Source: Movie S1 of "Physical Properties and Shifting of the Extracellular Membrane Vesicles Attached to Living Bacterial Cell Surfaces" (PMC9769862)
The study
Bacteria release nanometre-sized membrane vesicles (MVs) that can carry cargo such as the hydrophobic quorum-sensing signal C16-HSL. The authors use fluorescence and high-speed atomic force microscopy (AFM) to study how recipient cells of Paracoccus denitrificans receive MVs.

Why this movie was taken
It is the long live-cell topography recording made after purified MVs (1.1 × 10^9 particles/mL final) were added to the imaging chamber. The cell is a living AHL reporter cell (lacks the AHL synthase gene pdnI, carries a las-promoter gfp plasmid, plus a knockout to prevent clumping), fixed in place on poly-L-lysine-coated mica in PBS. There is no fluorescence: the image shows surface height, apparently with brighter meaning higher (no height scale is given). Single panel; scan area about 500 × 500 nm, scale bar 100 nm, recorded at 2 s per frame. The printed clock (h:min:s) runs from 00:06:06 to 01:22:46; its zero is presumably the MV addition, but this is not stated outright.

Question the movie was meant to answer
Does the surface of a living cell change after MVs are added, and if so, where and when?

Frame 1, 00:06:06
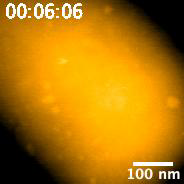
The living *Paracoccus denitrificans* cell meets its surroundings through a Gram-negative outer membrane, normally with lipopolysaccharide and proteins on its outer face and a thin peptidoglycan wall and the inner membrane beneath. Turgor and the wall keep the envelope rounded. Vesicles released by other cells would meet this outer surface first. They could bounce off, stick, or merge their lipids with it, and their C16-HSL, too hydrophobic to travel well in water, could then pass into the cell. Because this cell lacks PdnI, it should make no signal of its own, so any signal would have to come from outside. This recording follows the envelope's height, though, not signal delivery or GFP.

At about six minutes on the clock, the envelope is intact and convex, highest along the cell's long axis and sloping smoothly to both flanks, with no obvious pit, tear or large bulge. A few low bumps, roughly 15–30 nm across, sit on the crown and flanks, including one near the lower-left edge. They could be small vesicles already attached, surface protein or polysaccharide clusters, or the cell's own nascent blebs; without a frame from before vesicle addition, height alone cannot distinguish these. The frame therefore serves as an early reference, probably not an untreated baseline.

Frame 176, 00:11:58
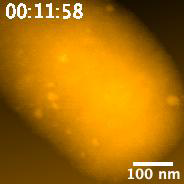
The envelope gains one discrete protrusion on its lower-left flank while the rest of the surface holds its pattern. Beside two bumps already present, a new one appears by about 00:07. It is ragged in several early scans, as if loosely held or moving under the tip, then by 00:10:54 becomes a rounded knob roughly 20–25 nm wide that is still there at 00:11:58. A vesicle that docked and then gripped more firmly would look like this, but so might a bleb the cell is pushing out of its own outer membrane. Height alone cannot decide, and nothing here shows fusion.

The other main bumps keep nearly the same places for six minutes, so they are anchored, fitting the low lateral mobility known for Gram-negative outer membranes. The cell probably did not narrow: the surrounding floor rises and seems to cut off its lower flank, hiding the edge bump noted earlier, most likely a height-range or levelling effect.

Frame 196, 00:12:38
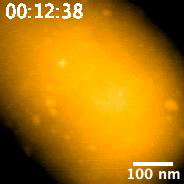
The envelope did not visibly remodel in these forty seconds: its established bumps stay attached and keep their arrangement. The crown bump, the left-flank cluster and the large knob at the opposite edge all shift together by only about 13 nm, so the sample or scan moved and the bumps did not travel through the membrane. Between 00:12:22 and 00:12:30 the floor suddenly drops away and the flanks look wider. Real swelling should have spread the bumps apart, so this is most likely a reset of the recorded height range.

The lower-left edge bump is visible again, probably the same one seen at six minutes, which supports the earlier reading that it was hidden rather than lost. The outer knob of the flank cluster looks ragged at 00:12:14 beside the cut-off, then compact at 00:12:38, so raggedness alone is weak evidence of a loosely held vesicle. A faint bump beside the right-edge knob could be new or merely better resolved. I see no sign of fusion.

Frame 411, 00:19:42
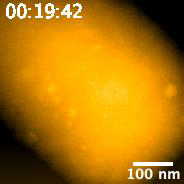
Not every protrusion on this envelope is firmly held: most stay put, but two let go. The right-edge knob, inner flank bumps and lower-left edge bump shift together by about 35 nm, as the field drifts. Against them, the crown bump weakens and streaks from about 00:16, steps about 35 nm toward the right flank by 00:17:58, rests there, then steps nearly 50 nm further by 00:19:42. The outer flank knob turns ragged, still holds its site at 00:18:06, and eight seconds later is gone from it; a faint bump, soon compact, stands about 80 nm away, where it stays. The crown bump's stop on the way favours displacement of one particle, while the flank knob's jump has no visible intermediate, so loss and a separate arrival remain possible for it.

Vesicles held by weak surface contacts could behave this way, whereas a bleb continuous with the outer membrane should be harder to shift. Both displacements run nearly along the streaks, probably the fast-scan direction, so the tip may have pushed them. My earlier statement that the main bumps are anchored therefore no longer covers these two. The envelope keeps its convex shape, with no clear fusion.

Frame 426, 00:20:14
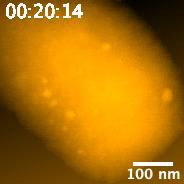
At least one protrusion on this envelope is still loosely held and shifts again, while the firmly held ones keep their spacing. The left-flank cluster and right-edge knob drift together by about 15 nm. Against that drift, the small streaked bump on the upper crown jumps roughly 40 nm toward the right flank between 00:19:50 and 00:19:58, then becomes a compact, rounded bump by 00:20:14. A vesicle with weak surface contacts could slip and find a better grip this way, but the jump again runs along the scan streaks, so the tip may have pushed it. Nearby on the lower flank, another bump blurs and then sharpens almost in place, perhaps wobbling on its attachment.

The small bump right of centre also leaves its site, too faintly to trace. The lower-left edge bump disappears as the floor level rises, as before, so it is probably hidden rather than released, and the cell's apparent narrowing has the same likely cause. I see no clear fusion.

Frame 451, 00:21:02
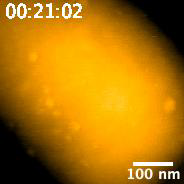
One protrusion on the upper crown is still mobile on the outer membrane, while its neighbours stay gripped. Against the steady left-flank cluster and right-edge knob, it moves about 30 nm diagonally by 00:20:22, pauses, then shifts roughly 35 nm further toward the right flank by 00:20:46. The first step crosses the scan streaks, so pushing along the fast-scan axis no longer explains every move. A weakly attached vesicle could slide and catch again like this, though the tip may still help.

By 00:21:02 that bump has left its site, and a similar one sits on the upper-left flank, where none was visible at 00:20:46. It could be a newly docked vesicle or the same one carried about 250 nm back; faint bumps on the right flank also leave further sliding possible. The lower-flank bump streaks, then sharpens within about 10 nm of its site, consistent with a flexible tether.

The lower-left edge bump reappears as the floor level falls, again suggesting it had been hidden. Nothing shows fusion.

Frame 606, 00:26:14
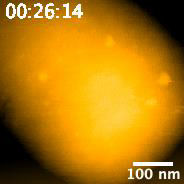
The mobile protrusion travels back across the outer membrane and then finds a firmer grip, while the right flank gains a stably held one. The left-flank and right-edge knobs stay about 300 nm apart as the field shifts, so they serve as landmarks. From the upper-left flank the mobile bump steps about 40 nm by 00:21:18 and about 65 nm more by 00:21:42. By 00:21:58 a streaked bump stands roughly 165 nm further on, on the upper right flank. It returns about 45 nm toward the crown by 00:22:06, smears again after 00:23, and holds its place from about 00:23:50. These stops make one carried vesicle likelier than repeated loss and docking, although a disturbed scan at 00:21:50 hides part of the path. The travel runs mostly along the scan streaks, in both directions, so the tip probably drags it.

The newcomer, absent at 00:23:18, sits about 65 nm from the right-edge knob by 00:23:26 and stays there despite streaking. So sudden an appearance suits a vesicle that docked or slid in from beyond the field better than a growing bleb. The lower-flank bump I called tethered is gone by 00:21:58, so any tether was temporary.

The crown looks higher after 00:22:54, but the whole field tilts evenly, so levelling is likelier than swelling. I see no clear fusion.

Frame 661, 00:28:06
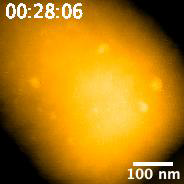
The envelope now holds all four of its prominent protrusions firmly, including the one that was roaming a few minutes ago. The left-flank and right-edge knobs, the upper-crown bump and the right-flank newcomer shift together by about 24 nm, nearly all of it before 00:26:38. Their mutual spacing changes by only a few nanometres, so the sample or scan moved. This strengthens the idea that the mobile bump found a firmer grip: it has stayed put since about 00:24:30 under the same repeated scanning.

The newcomer keeps its site but alternates between streaked and compact, ending compact and bright at 00:28:06. A soft vesicle that is attached yet can wobble or deform under the tip would do this, though a flexible bleb also fits.

Small bumps also appear on the crown, one at 00:27:26 that is gone by 00:27:50 and another at 00:28:06. They may be brief vesicle contacts or scan noise. Two faint lower-left-flank bumps hold their places from 00:26:38. Nothing shows fusion.

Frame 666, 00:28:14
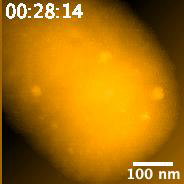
The outer membrane keeps all four prominent protrusions in place, with no clear remodelling over these eight seconds. The left-flank and right-edge knobs, the upper-crown bump and the right-flank newcomer all shift together by about 22 nm, and the faint lower-left-flank bumps shift with them. Their mutual spacing changes by only a few nanometres, so the sample or scan jumped and nothing slid through the membrane.

The newcomer goes from compact to smaller and streaked without leaving its site, again fitting a soft, attached vesicle that wobbles or deforms under the tip, or a flexible bleb. One scan cannot show that it is flattening or fusing.

The small crown bump at 00:28:06 has no counterpart at its shifted position, so it was a brief contact or noise. The crown's apparent extra height also vanishes while the floor appears brighter, which supports a height-range or levelling change rather than a loss of turgor.

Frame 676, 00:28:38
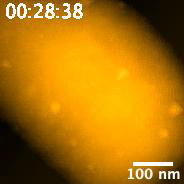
The outer membrane keeps its four prominent protrusions gripped while the whole cell moves relative to the scan. The left-flank and right-edge knobs, the upper-crown bump and the right-flank newcomer shift together by about 60 nm, nearly all before 00:28:30, then hold still. Their spacing changes by no more than about 5 nm, and the faint lower-left-flank bumps come along, so this was a sample or scan shift, not sliding in the membrane. It also explains why the rounded end leaves view; the cell need not have lengthened.

A bump enters at the left edge by 00:28:30. Its earlier position would have lain outside the field, so it need not be a new arrival.

The newcomer is still streaked at 00:28:22 but compact again at 00:28:30 and 00:28:38. That recovery argues against progressive flattening and fits a soft vesicle or flexible bleb disturbed by the tip. The crown bump looks elongated diagonally at its site, perhaps deforming likewise. Nothing shows fusion.

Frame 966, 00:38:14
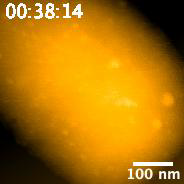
The outer membrane redistributes attached material: its left-flank knob breaks up in two sudden steps while a protrusion builds on the crown. Until 00:32:30 the knob is full and rounded and the crown has only a faint spot there. Eight seconds later the knob has lost about half its bulk, and a compact bump stands roughly 205 nm away on the crown. The remnant holds steady until 00:37:02, then is almost gone at 00:37:10, just as the crown bump thickens and lengthens. Each time the crown gains nearly what the flank loses, so the knob was probably two or more vesicles held together that slid off in turn. Blebs continuous with the outer membrane should not travel like this. The slide itself is too quick to see here, and loss with separate docking would have to coincide twice. The two sites lie along the scan streaks, so the tip may have pushed them.

Such abrupt steps do not fit slow collapse or lipid merging on the flank. I had called this knob firmly held, which no longer applies. The crown bump is ragged and roughly 50–80 nm long at 00:38:14, as if the latest arrival were still loose, or dragged by the tip. The other three prominent protrusions shift together by about 30 nm, so they remain attached.

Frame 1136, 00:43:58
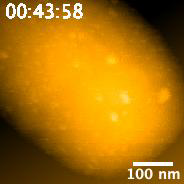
The outer membrane gathers more raised material on its crown: the right-flank protrusion I called firmly held lets go and slides there. It is still compact near its site at 00:40:38, starts to smear at 00:40:46, streaks at 00:40:54, and by 00:41:10 stands compact about 60 nm toward the crown. It rests there for some twenty seconds, steps about 30 nm further by 00:41:34, then keeps about 55 nm from the raised crown patch through 00:43:58. Successive scans catch it at intermediate positions, so this is one particle sliding and not loss with separate docking. A weakly attached vesicle could slip and find a better grip like this, whereas a bleb rooted in the outer membrane should not. The path runs nearly along the scan streaks, so the tip may help, but this particle and the earlier left-flank material moved in opposite directions and both stopped on the crown.

The crown patch is compact by 00:39:10, so its earlier length was probably tip drag or loose material. From 00:42:06 the right-edge knob is broader and irregular, perhaps deforming or gaining a neighbour. Smaller bumps join the crown group, but nothing clearly fuses. The rounded end appears as the floor brightens while landmarks barely move, so the cell probably did not shorten.

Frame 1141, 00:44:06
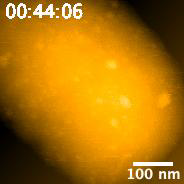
The outer membrane keeps its crown group and landmark protrusions attached, with no clear remodelling in these eight seconds. The upper-crown bump, the right-edge knob, the former right-flank bump now on the crown and the faint left-edge bump all shift together by about 12 nm. The lower-left flank moves with them, so the sample or scan drifted. That drift also carries the rounded end toward the edge of the field, so the cell need not have grown.

The raised crown patch changes from blocky to a smoother diagonal oval, and the bump below it looks lower, but both stay within a few nanometres of their expected sites. Soft vesicles deforming under the tip, or flexible blebs, would look like this; one scan cannot show sinking or fusion. A faint bump on the upper-left crown lies about 23 nm from where drift alone would put it. It may be a weakly held vesicle slipping, or a different small bump or noise.

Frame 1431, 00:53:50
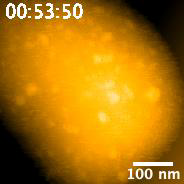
The outer membrane is gathering protrusions, on the flanks as well as around the crown group, and they arrive in two ways. Some come suddenly: a bump appears on the upper right flank at 00:45:18, streaks along the scan at 00:45:26, and by 00:45:34 sits about 30 nm from the upper-crown bump, making a lasting doublet. A loosely held vesicle that slid about 40 nm and caught beside another would look like this.

Others emerge in place. Two left-flank bumps are faint by 00:48:54 and rise over a few minutes, the outer one by about 00:51:20 and the larger by 00:52:30, ending as rounded knobs about 25 nm wide and 40 nm apart. The larger stands within about 10 nm of where the earlier left-flank knob had been, so that patch of envelope may be sticky or may have kept a remnant. Slow growth would suit blebbing, or small vesicles adding one by one; the right-edge knob keeps its relief, so sharper tracking alone is unlikely.

Another bump rises and partly falls beside the crown patch from about 00:48:54, and small bumps multiply on the upper-left flank and around the rounded end. The shared drift is about 30 nm. Nothing clearly merges.

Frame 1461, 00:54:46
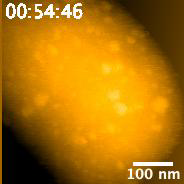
The outer membrane holds its crown group and gains one protrusion on the right flank. A bump appears about 60 nm from the right-edge knob between 00:54:30 and 00:54:38, near the place the slid-in bump had left earlier, and is there again at 00:54:46. So sudden an arrival suits a vesicle docking or sliding onto a patch that has held one before, rather than slow blebbing.

The bump that slid onto the crown from the right flank stays about 55 nm from the main crown bump. It looks low at 00:54:38 and 00:54:46, but at 00:54:38 every landmark loses relief together, including both flank knobs, and the crown dims as the floor level changes. By 00:54:46 most of its height above the surrounding membrane is back, so nothing here reports absorption or release.

The bump beside the crown patch flickers but is still present, so material there is probably loosely held. The outer left-flank knob streaks, then turns compact in place, suggesting flexible attachment. The landmarks shift together by about 33 nm, nearly all after 00:54:14, so the sample or scan moved.

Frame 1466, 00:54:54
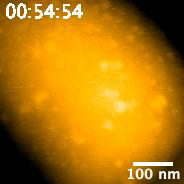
The outer membrane did not visibly remodel in these eight seconds. The bump that slid onto the crown now stands out clearly, but its height above the surrounding membrane is nearly the same in both scans. It also lies within about 5 nm of where the shared drift of about 7 nm would put it, still about 55 nm from the main crown bump. It therefore neither sank nor rebounded: the crown brightens overall as the floor darkens, so a changed levelling or height range made it look taller. An attached vesicle that simply stayed put explains both scans.

The bump near the right-edge knob is present again, so it is attached rather than a one-scan contact. The outer left-flank knob looks dimmer only because that flank darkens; its local relief is unchanged. The crown patch is drawn out along the scan streaks, fitting loosely held or deformable material. Nothing shows fusion.

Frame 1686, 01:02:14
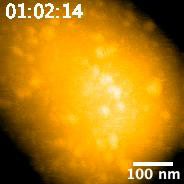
The outer membrane is accumulating and holding more protrusions, along the crown and on the flanks. The upper-crown bump, right-edge knob and left-flank pair shift together by about 40 nm but keep their spacing, so they stay attached. The recently arrived right-flank bump lets go at 00:56:14, streaks, and its site is empty at 00:56:22, when a streaked bump lies about 70 nm toward the crown; by 00:56:38 that bump is compact, about 45 nm from the one that slid in earlier, and it stays. A vesicle thus probably slid from the flank and caught among the crown group, as another did before; the path lies nearly along the scan streaks, so the tip may have pushed it.

Another bump grows above the crown patch over about two minutes, making a diagonal row. Farther down the crown, and on the lower left of the crown group, bumps grow in place over several minutes, while small bumps multiply on the upper-left flank. Slow growth could be blebbing or repeated docking near vesicles already held. The row looks like one ridge at 01:01:02 but separates again, so it did not fuse. The crown's extra brightness between the bumps fits an even tilt of the whole field, so it is levelling rather than swelling.

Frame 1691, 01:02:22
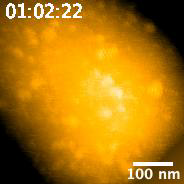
The outer membrane keeps all its protrusions attached, with no visible remodelling in these eight seconds. The diagonal row, the bump that slid in earlier and the right-edge knob shift together by only about 5–8 nm, so the sample or scan drifted slightly. The bump pair farther down the crown looks weaker, but the height of its taller member above the surrounding membrane is the same in both scans. The whole crown dims nearly evenly as the floor beyond the rounded end brightens, so a reset height range makes the pair seem to sink; nothing reports collapse, release or lipid merging.

The same reset dims the crown between the bumps, which argues against local swelling there. The pair and the row keep their places under repeated scanning, as attached vesicles or blebs would.

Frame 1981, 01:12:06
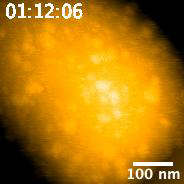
The outer membrane keeps its crown cluster in place for ten more minutes and gains bumps on the right flank. The diagonal row, slid-in bump, upper-crown doublet and left-flank pair shift together, about 30 nm one way and then back past their start. Their spacing changes by only a few nanometres, so these attachments now hold against repeated scanning.

The main bump of the lower-crown pair stays prominent until about 00:69 on the clock (01:09), then loses roughly a third of its local relief by 01:12:06. The slid-in bump and the left-flank bumps dip more modestly at the same time, while the row keeps its height. A loss shared by separate bumps is more likely poorer tracking on that side than several vesicles flattening at once, although partial collapse remains possible. The bump left of the slid-in one persists throughout.

Toward the rounded end, two right-flank bumps roughly double in relief without moving, and a small bump attaches about 35 nm from the right-edge knob from about 01:03:30. Because the right-edge knob itself stays constant, these are probably real growth, from blebbing or vesicles adding in place. Nothing clearly fuses.

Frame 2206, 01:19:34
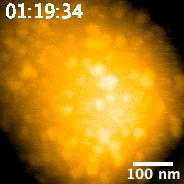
The outer membrane is accumulating small protrusions near the rounded end and around the crown cluster, while older attachments keep their grip. The left-flank pair, diagonal row, slid-in bump and right-flank knob shift together by about 40 nm but keep their mutual spacing, so the sample or scan drifted. A new bump beside the row's lower end appears by 01:13:18 and persists about 38 nm away; another slowly sharpens near its upper end. Toward the rounded end, faint bumps rise in place into a group of several knobs by 01:19:34. Vesicles docking and settling near one another would explain this, and local blebbing could too; the right-flank knob's own relief does not rise, so tracking alone does not.

Attachment is not permanent everywhere: the small bump above the right-flank knob is there at 01:77:58 of elapsed minutes (01:17:58) and gone eight seconds later, as a released or displaced vesicle would be. The second member of the upper-crown doublet loses about a third of its relief in place, from partial flattening or poorer tracking.

The broad brightening between the row and the rounded end matches an even tilt of the whole field, darker at one end and brighter at the other, so it is levelling rather than envelope swelling. The row's bumps remain distinguishable, so they have not clearly merged.

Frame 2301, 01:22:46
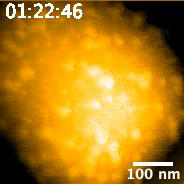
The outer membrane ends the recording with its attached bumps still gripped. The diagonal row, slid-in bump, right-flank knob and left-flank pair shift together by only about 5–10 nm, mostly drift. On the right flank, a smaller neighbour of the knob gains relief in place, and the two look joined into a ridge from 01:21:10, but two peaks remain. They could be vesicles touching or starting to merge, or soft material smeared by the tip. The bump beside the row's lower end streaks, fades, partly returns, then becomes a rough raised patch, so it is probably loose or deformable rather than absorbed.

The crown toward the rounded end stays bright, as before; that brightness belongs to a tilt of the whole field and is not evidence of swelling. The roughness on top of it is real, because individual knobs stand out there.

Across the recording, the living cell's surface did change: bumps gathered on the crown from about 33 minutes, partly by sliding in from both flanks, and the flanks and rounded end filled with knobs mainly after 48. Vesicle docking, sliding and clustering is my preferred reading for the sudden arrivals; blebbing remains possible for bumps that grew slowly in place. Height shows neither completed fusion nor C16-HSL delivery.

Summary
The living cell meets vesicles at its outer membrane, where they could stick, slide, detach or merge, and so might deliver hydrophobic C16-HSL. At 00:06:06 the envelope is smooth and convex with a few low bumps. Until about 00:26 its surface changes little overall: some protrusions hold their spacing, while others step tens of nanometres and one is carried more than 250 nm across the cell before gripping. The crown then fills by transfer. At 00:32:38 and 00:37:10 the left-flank knob loses material in single steps while a crown bump about 205 nm away gains nearly as much; at 00:41 a right-flank bump slides onto the crown, and at 00:56 another does. From about 00:48 further bumps also grow in place over minutes on both flanks, and after 01:13 near the rounded end. By 01:22:46 the whole visible surface is knobbly. No bump was seen to be absorbed: apparent sinking at 00:54 and 01:02 came from changed image levels. Docking, sliding and clustering is my preferred reading; blebbing remains possible for the slow risers.

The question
Yes, this cell's surface changes during the recording, first by small exchanges and later by lasting accumulation. Comparing 00:06:06 and 00:21:02 with 00:38:14, 00:54:54 and 01:22:46 shows where and when: on the crown from about 33 minutes, where bumps go from fewer than one to about five per 100 × 100 nm, and on the flanks mainly after 48, where roughness about doubles by the end. Established knobs keep roughly constant relief meanwhile, so this is not just image gain. The movie answers where and when clearly for one cell, but only partly whether vesicles caused it. Recording began after vesicle addition, and it has no earlier frame, vesicle-free control or vesicle label. It does not show fusion or signal delivery; a companion phase recording shows one bump's phase signal fading within about a minute while its neighbour stays stable, so height alone may miss such events. In other work, one vesicle of this species carries enough C16-HSL to trigger a cell (PMC5437348), so even a few merging vesicles would matter.

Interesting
1. Particles from both flanks end up on the crown beside earlier ones. The slide at 00:41 is certain, since successive scans catch it; the other transfers rest on matched loss and gain within about eight to sixteen seconds. Held vesicles or a sticky envelope patch may capture more, but nearly all moves run along the scan lines, so the tip probably pushes and the crown may only be where pushing stops. Test by rotating the scan, varying force, pausing scanning, and altering lipopolysaccharide or surface proteins.

2. Protrusions arise in two ways: suddenly, as whole bumps, or gradually in place over minutes. The first suits docking or sliding vesicles, the second blebbing or repeated small additions. Fairly sure of the two patterns, not of their causes. Test with labelled vesicles, correlated fluorescence–AFM, many cells and equally scanned cells without vesicles.

3. The left-flank knob came apart in two pieces, and a new knob later grew within about 10 nm of its site. Vesicles may arrive as aggregates, and some envelope sites may hold them repeatedly. Moderate confidence, from one case. Test with size-sorted vesicles and maps of adhesion and stiffness before and after binding.

